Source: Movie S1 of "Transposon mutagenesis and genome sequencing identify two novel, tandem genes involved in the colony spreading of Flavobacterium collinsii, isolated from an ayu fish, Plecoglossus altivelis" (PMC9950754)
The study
The authors work with Flavobacterium collinsii GiFuPREF103, a bacterium isolated from the gills of a diseased ayu fish. They make transposon-insertion mutants, pick ones with altered colonies, and compare them with the wild type in colony growth, single-cell behaviour on glass, surface properties and biofilms.

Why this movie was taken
It is the wild-type reference for the single-cell assay on glass; two companion movies show the mutants FTN25 and FTN26. Cells grown overnight in MCP broth at 20°C with shaking were put into a tunnel slide (glass slide, double-sided tape, coverslip), left for 3 min and filmed at 20°C. Single panel, phase contrast, no fluorescent marker: bacteria appear as dark rods with bright halos on grey. The printed clock runs from 00:00 to 01:00 (60 s) over 61 frames, so about 1 s per frame. Scale bar 50 µm.

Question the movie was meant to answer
What do individual wild-type cells do on a glass surface over one minute: do they change position, how fast, and in what directions?

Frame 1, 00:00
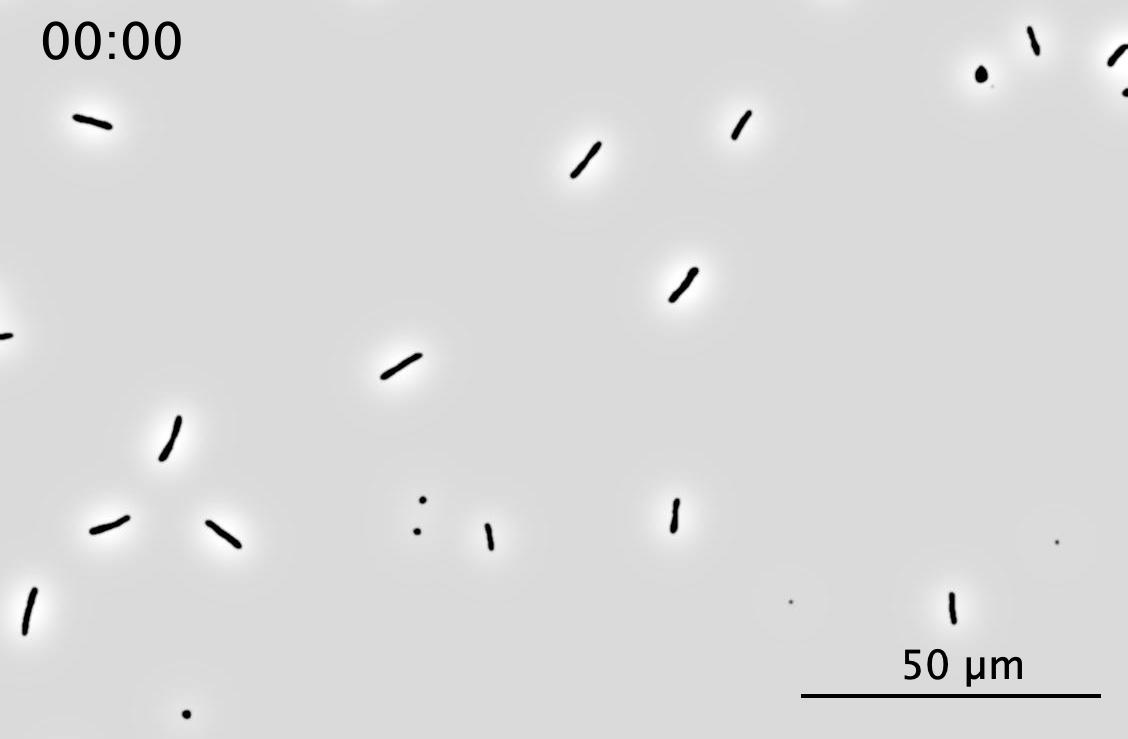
Each rod is a single *Flavobacterium collinsii* cell that has settled on or very near the glass, about 5 to 8 µm long and mostly well separated from its neighbours, so each can be judged on its own. Flavobacteria lack flagella and move over surfaces by gliding. In the well-studied relative *F. johnsoniae*, the proton gradient across the inner membrane powers GldL–GldM motors, which drive adhesins such as SprB along a looping track on the outer membrane. When a moving adhesin grips the glass, the cell body is pushed the other way, typically at 1 to 3 µm per second. The type IX secretion system exports the adhesins, linking gliding to secretion. *F. collinsii* probably uses similar machinery.

The movie tests whether these wild-type cells adhere and glide, setting the reference for the mutants. Most rods are in sharp focus along their whole length, so they lie flat with plenty of side wall available for adhesin contact. Their long axes point in many directions, with no sign of flow alignment. A few have a slight waist and may be preparing to divide. The compact dots could be upended rods, rounded cells or debris. One frame cannot show whether any cell is moving.

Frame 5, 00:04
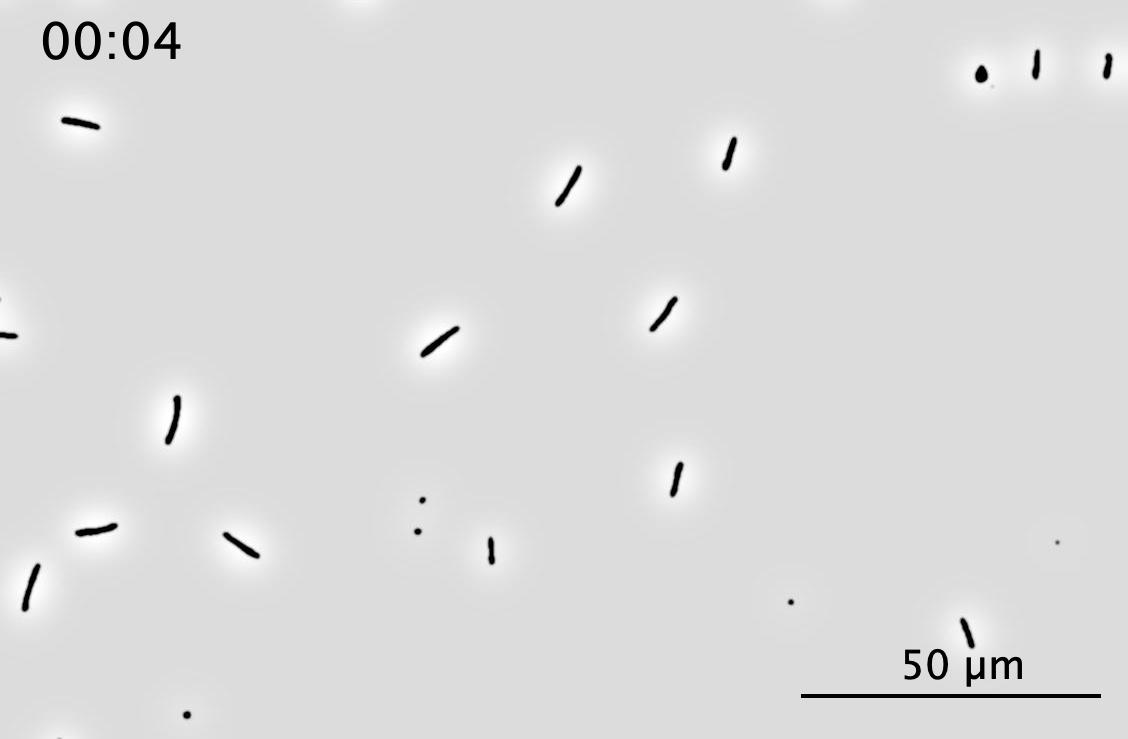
Nearly every well-visible rod is gliding: each has adhered and is pushing itself along the glass roughly parallel to its own long axis, led by one pole. The fastest, near the centre, covers about 8 µm in 4 s (roughly 2 µm/s), and others cover 2 to 6 µm (about 0.5 to 1.5 µm/s). These speeds overlap the usual range for *F. johnsoniae*.

Neighbouring cells travel in different, sometimes opposite directions while the compact dots stay put, which argues against flow or stage drift. The steady displacement from second to second argues against Brownian jitter. Almost every cell holds its leading pole over this interval; the horizontal rod at lower left slips back about 0.7 µm for one second before advancing again, the only hint of a reversal among the clearest cells.

Paths are not perfectly straight: several cells swing their axes by 10 to 20° as they advance. Probably adhesins gripping the glass at different points along the body push unevenly and steer it, and differing numbers of engaged adhesins could explain the spread of speeds. Neither adhesins nor motors are visible here.

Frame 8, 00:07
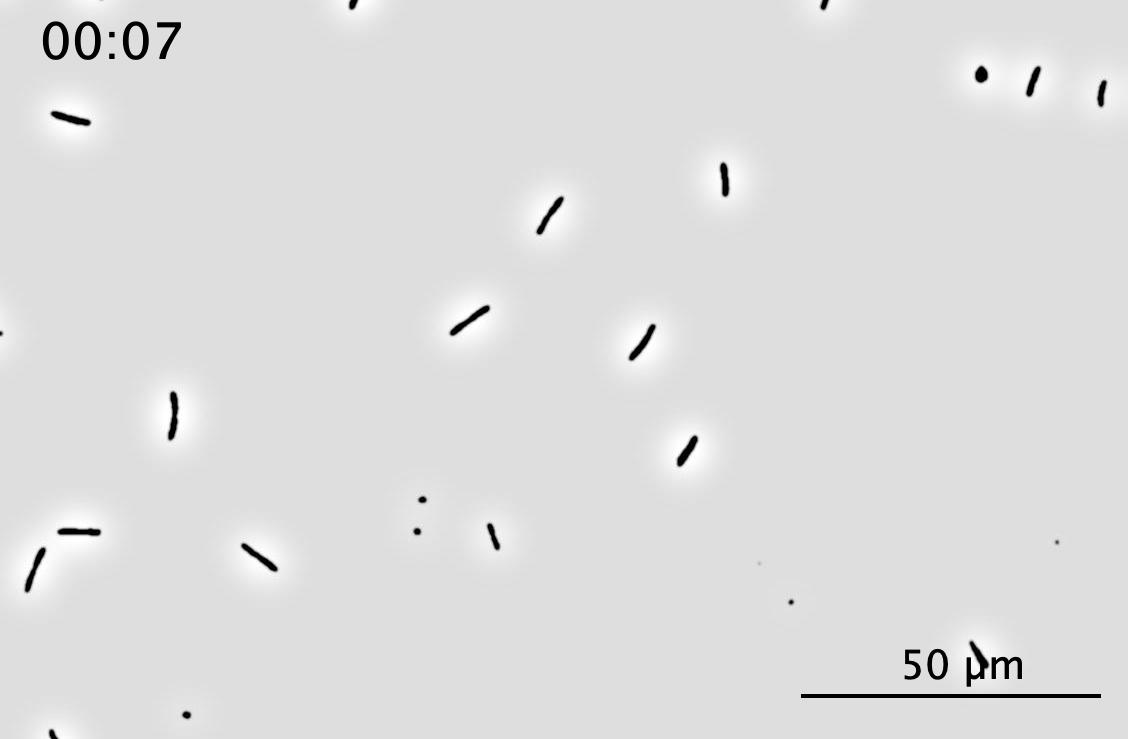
The cells mostly keep gliding with the same pole in front, but the first clear reversal appears: the short rod beside the two dots stops sliding toward its lower pole, backs up about 3 µm between 00:04 and 00:06, then turns back again by 00:07. It has no neighbour near it, so no collision is needed to switch direction. Three rods near the centre each travel about 6 µm in 3 s (2 µm/s), two of them opposite to the third. Most others manage about 0.6 to 1.7 µm/s. The curved rod to their left is slowest: it creeps only about 0.5 µm while its body flexes slightly. Possibly its adhesins are pulling against one another, or part of it is stuck.

Steering is clearer now. The upper-right and lower members of the central group turn their axes by about 20° while still advancing, one toward its left and the other toward its right. This favours variable adhesin grip over a fixed turning bias, though the sample is small. New cells glide into view, and two rods at lower left converge to within about 4 µm without touching.

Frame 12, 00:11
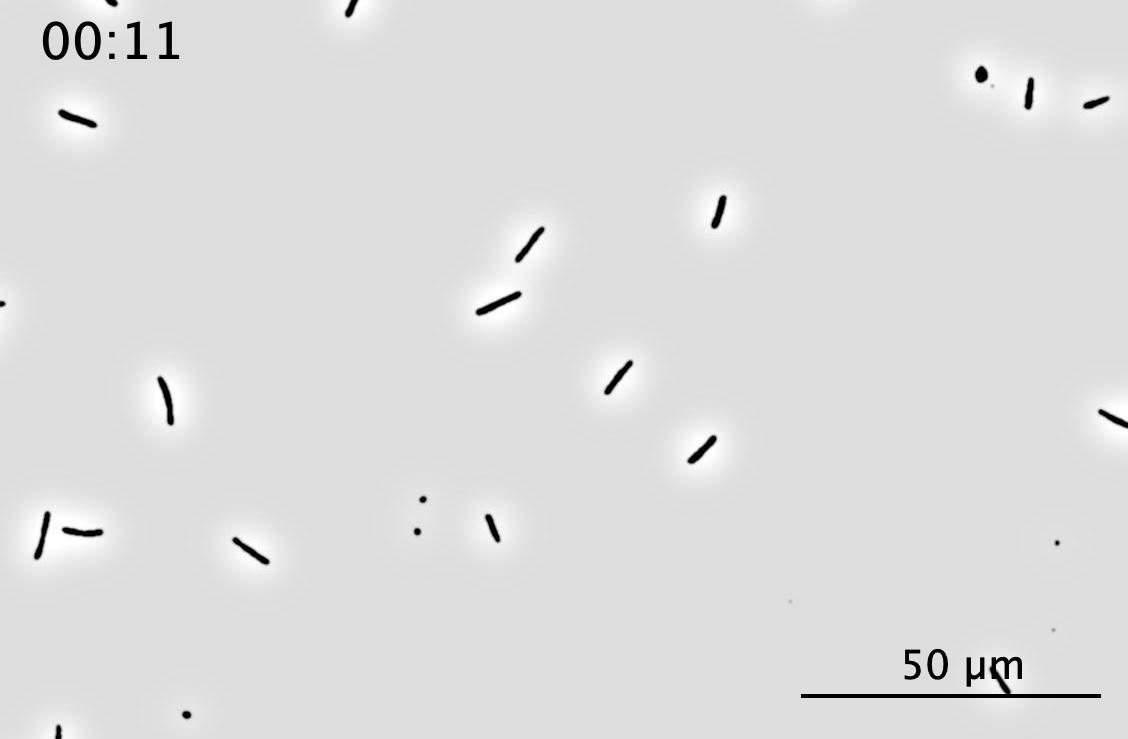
Switching of the leading pole now spreads to more cells while others keep gliding steadily, so direction is set cell by cell. The upper-left rod advances about 1.5 µm, then glides nearly 3 µm the opposite way. In the lower-left pair, the horizontal rod moves until it almost meets its neighbour at 00:08, then withdraws about 2 µm while the neighbour continues at about 1.5 µm/s. Contact might have triggered this, but the upper-left rod reverses with no cell nearby, and so does the rod left of the two dots, which backs up about 2 µm.

In *F. johnsoniae*, adhesins travel toward both poles (PMC9870892), so a reversal may mean that those moving the other way now grip better; a switch in the motor's own direction is another possibility, since a track-associated protein can set it (PMC12239597). Competing grip could also explain the lower central rod, which slows to about 0.6 µm/s while swinging its axis about 30° and partly back, and the short far-right rod, which pivots most of a right angle within a second. The curved rod now advances about 3 µm, so it was not permanently stuck.

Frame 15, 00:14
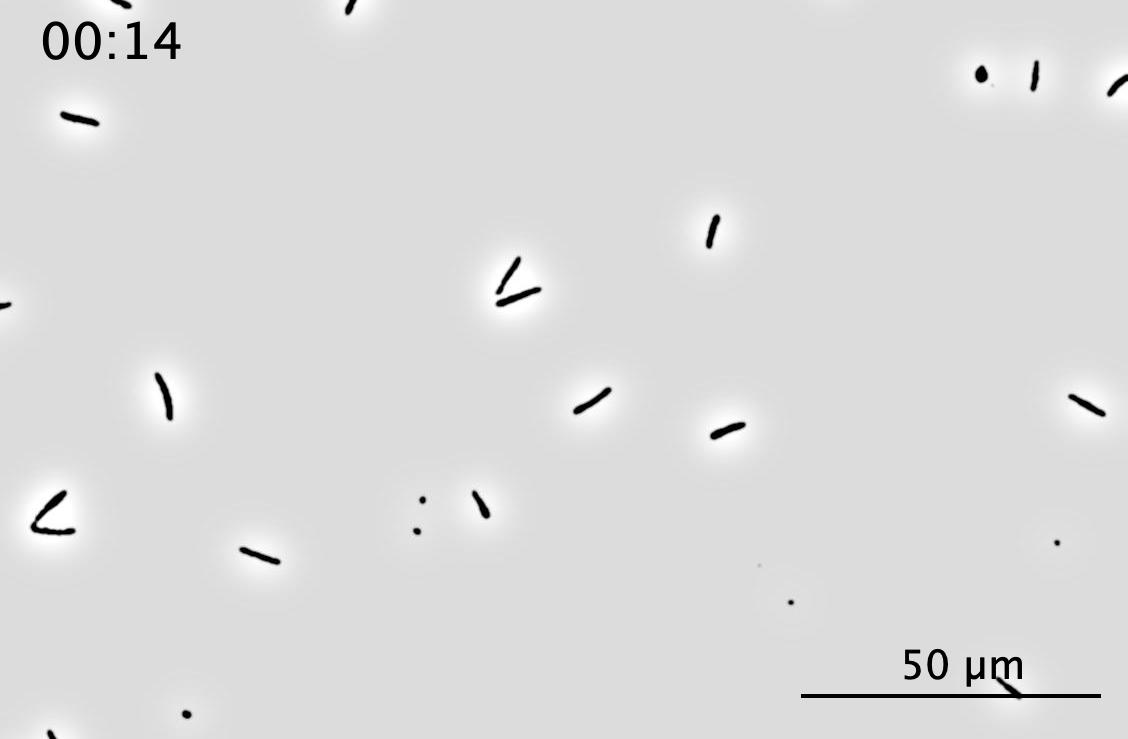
Contact does not necessarily make a cell turn back. In the lower-left pair, the horizontal rod has reversed again and glides into its neighbour's flank by 00:12. It carries on, covering about 5 µm in 3 s (1.6 µm/s) while the two bodies overlap. That weakens contact as the cause of its earlier withdrawal. The neighbour keeps advancing about 4 to 5 µm, but after contact its axis swings about 30°, probably because the push on its rear half helps steer it.

The central pair pass within about 1 µm in nearly opposite directions, at about 2.1 and 1.1 µm/s, without stalling. The two rods below them also glide oppositely at about 2 and 1.8 µm/s, each curving about 20° to its right, while other cells bend left, so no shared turning bias emerges. The lower of the two is the rod that had slowed and swung, so its slow phase was temporary.

The short rod beside the two dots, after shuttling, now runs at about 1.4 µm/s. The upper-left rod only shuttles about 1 µm and the curved rod again creeps, possibly through opposing or weak adhesin grip.

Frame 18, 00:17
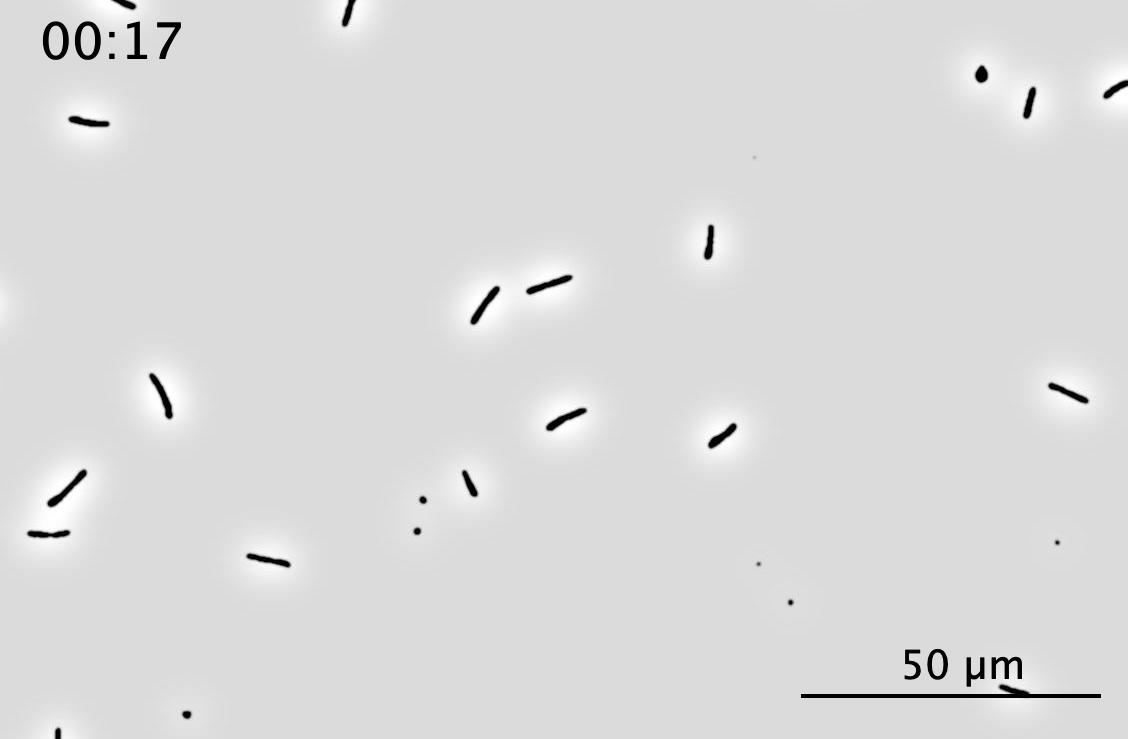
The cells separate without sticking after contact, and the speed differences now look like each cell's own stop-and-go. The central pair glide apart at nearly 2 µm/s in opposite directions. In the lower-left pair, the diagonal rod leaves at 1.6 µm/s, while the horizontal one stalls, creeping about 1 µm forward and partly back. Its motors need not have stopped: opposing adhesins could cancel each other.

Slow cells tend to turn instead of advancing. The curved rod keeps its lower pole in place while the other pole sways about 1 µm, suggesting it is held near one end. The short rod beside the two dots glides at about 1.9 µm/s for 2 s, then nearly stalls as its axis swings back.

Reversals again occur without contact. The rod at the lower right of the central group backs up about 2 µm within one second while its axis swings nearly 20°, then restarts, ending close to where it began. The isolated rod at the upper right of the group backs up just under 1 µm, then resumes its original course at about 1.4 µm/s.

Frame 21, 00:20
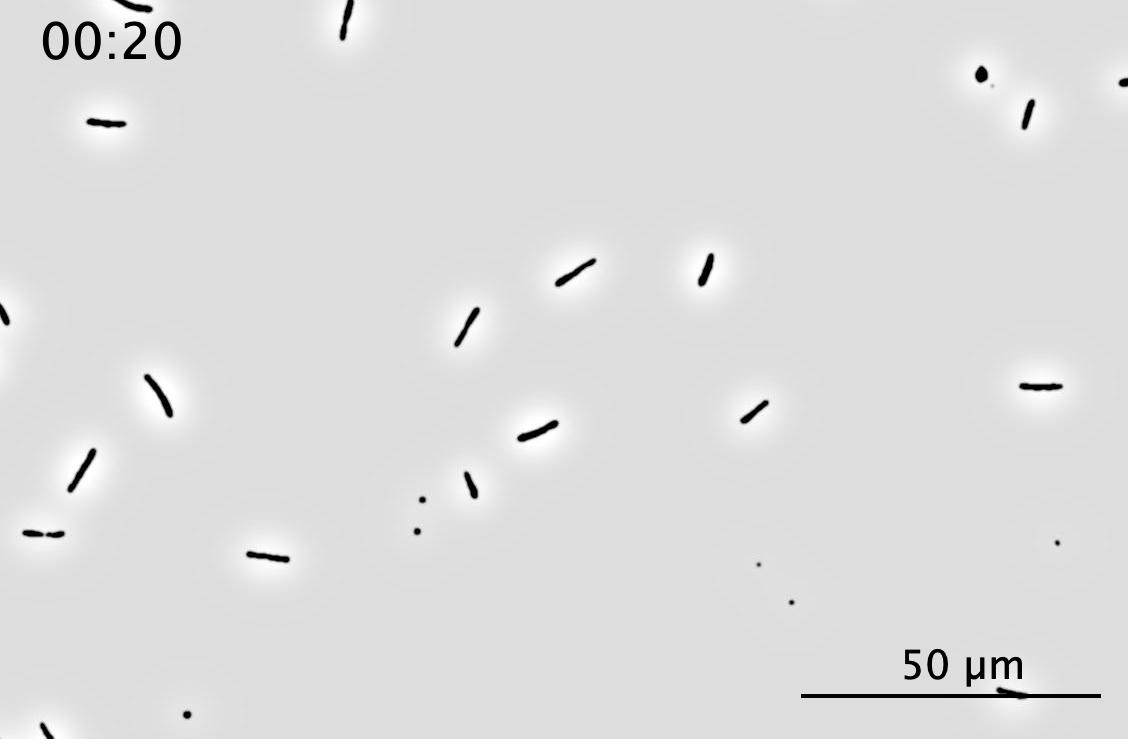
Most cells hold one leading pole for the full 3 s, while three others reverse, so runs and shuttling coexist. The rod at the lower right of the central group, which had just reversed and swung its axis, now glides about 7 µm (2.2 µm/s), the fastest here. Its recovery suggests a passing change in adhesin grip or drive direction, not a loss of motor power.

The short rod beside the two dots backs up about 1.7 µm, then advances again nearly as far. The horizontal rod to its left shuttles similarly, and the short far-right rod glides about 3 µm, then retreats 1 µm. None touches a neighbour, which again points to internal switching.

Steering stays mixed: the longer far-right rod bends about 20° to its left at 1.6 µm/s, while the upper-right central rod bends about 15° to its right. The curved rod only sways.

The creeping lower-left rod shows a sharp mid-cell waist for this one frame. A division site is possible, but a waist can also come from the cell tilting partly off the glass, and 3 s is too short to show division progressing.

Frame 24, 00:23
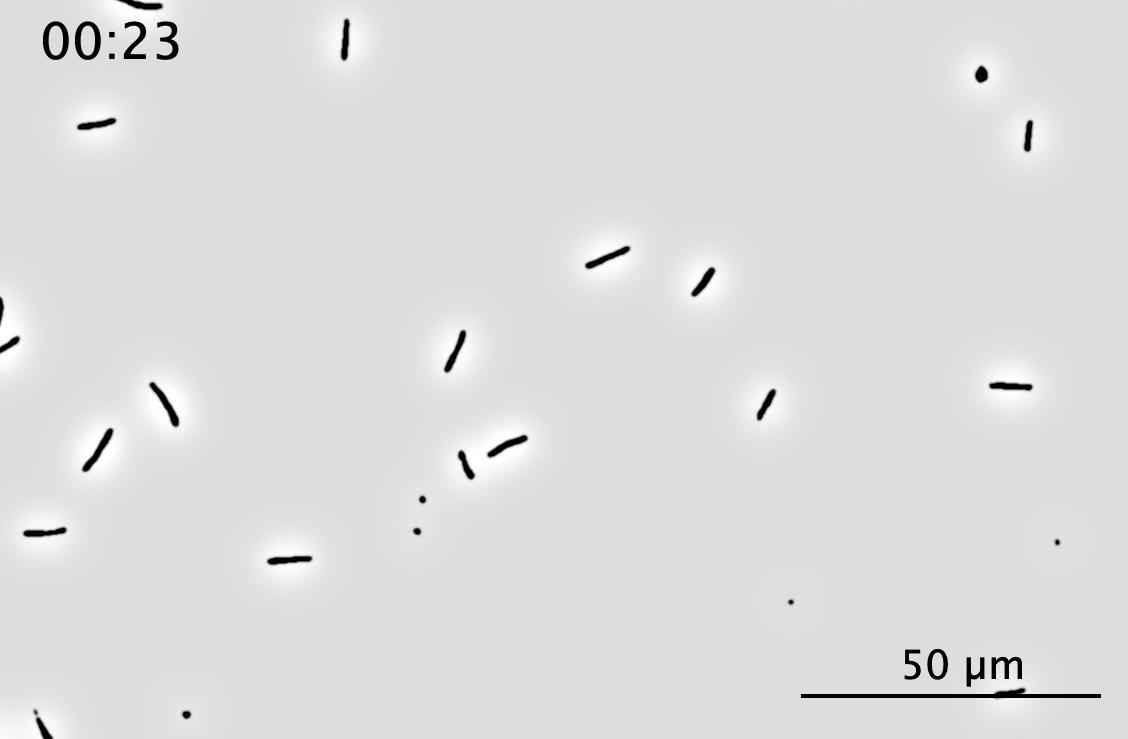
The cells mostly run without reversing over these 3 s, even those that were shuttling. The horizontal rod left of the two dots now glides steadily at about 1.2 µm/s, so shuttling is a passing state of a cell. The upper central rod and the one to its lower left travel in roughly opposite directions at about 2 and 1.5 µm/s. The upper-left rod is the exception: it pauses, then reverses and glides about 2 µm back, again with no neighbour near.

The short rod beside the dots advances about 3 µm in 2 s, then stalls with its approaching neighbour still roughly 4 µm away, so contact did not stop it. At the lower right of the central group, the previous fast runner slows from about 1.2 to 0.5 µm/s as its axis turns some 20°, which fits uneven adhesin grip turning thrust into rotation.

The curved rod slides about 2 µm toward its lower pole, mostly in the last second, so that pole is not firmly anchored. The waist seen in the lower-left rod at 00:20 is gone by 00:21, which fits a change in body tilt or focus better than division.

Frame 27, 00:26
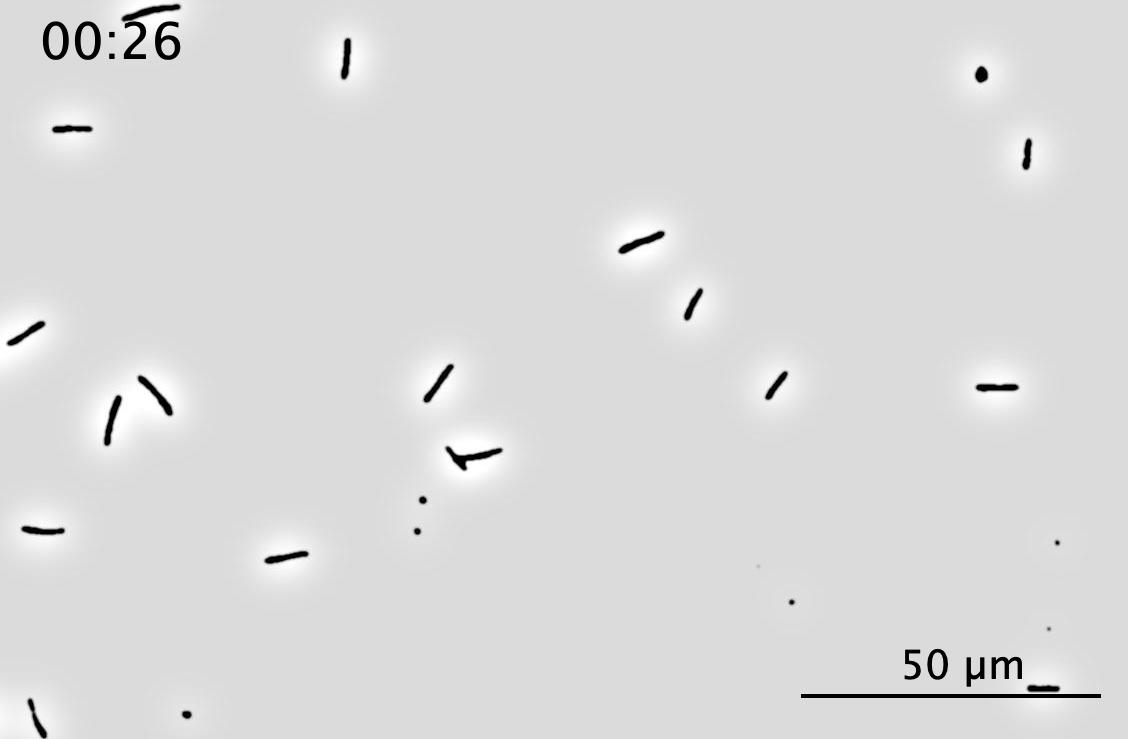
A head-on-flank collision shows that contact can accompany a stall. The rod approaching the short cell beside the two dots glides at about 2 µm/s, reaches it by 00:25, then moves only about 0.5 µm in the next second. The short cell has meanwhile switched direction: it first slides about 1 µm toward its lower pole, then backs off about 3 µm toward its upper pole, still touching the other rod and swinging its axis about 15°. Contact could have caused the switch, mechanically or by changing adhesin grip, but this cell had already reversed without contact, so coincidence remains possible.

Elsewhere long runs persist. The uppermost central rod holds about 2 µm/s, and the rod at the lower right of the central group recovers to about 1.2 µm/s, so its slowing was temporary. The horizontal rod left of the dots backs up nearly 1.5 µm and then returns about 1 µm, another run ending with no neighbour near. The diagonal rod at left glides at about 1.8 µm/s while turning nearly 20° to its left.

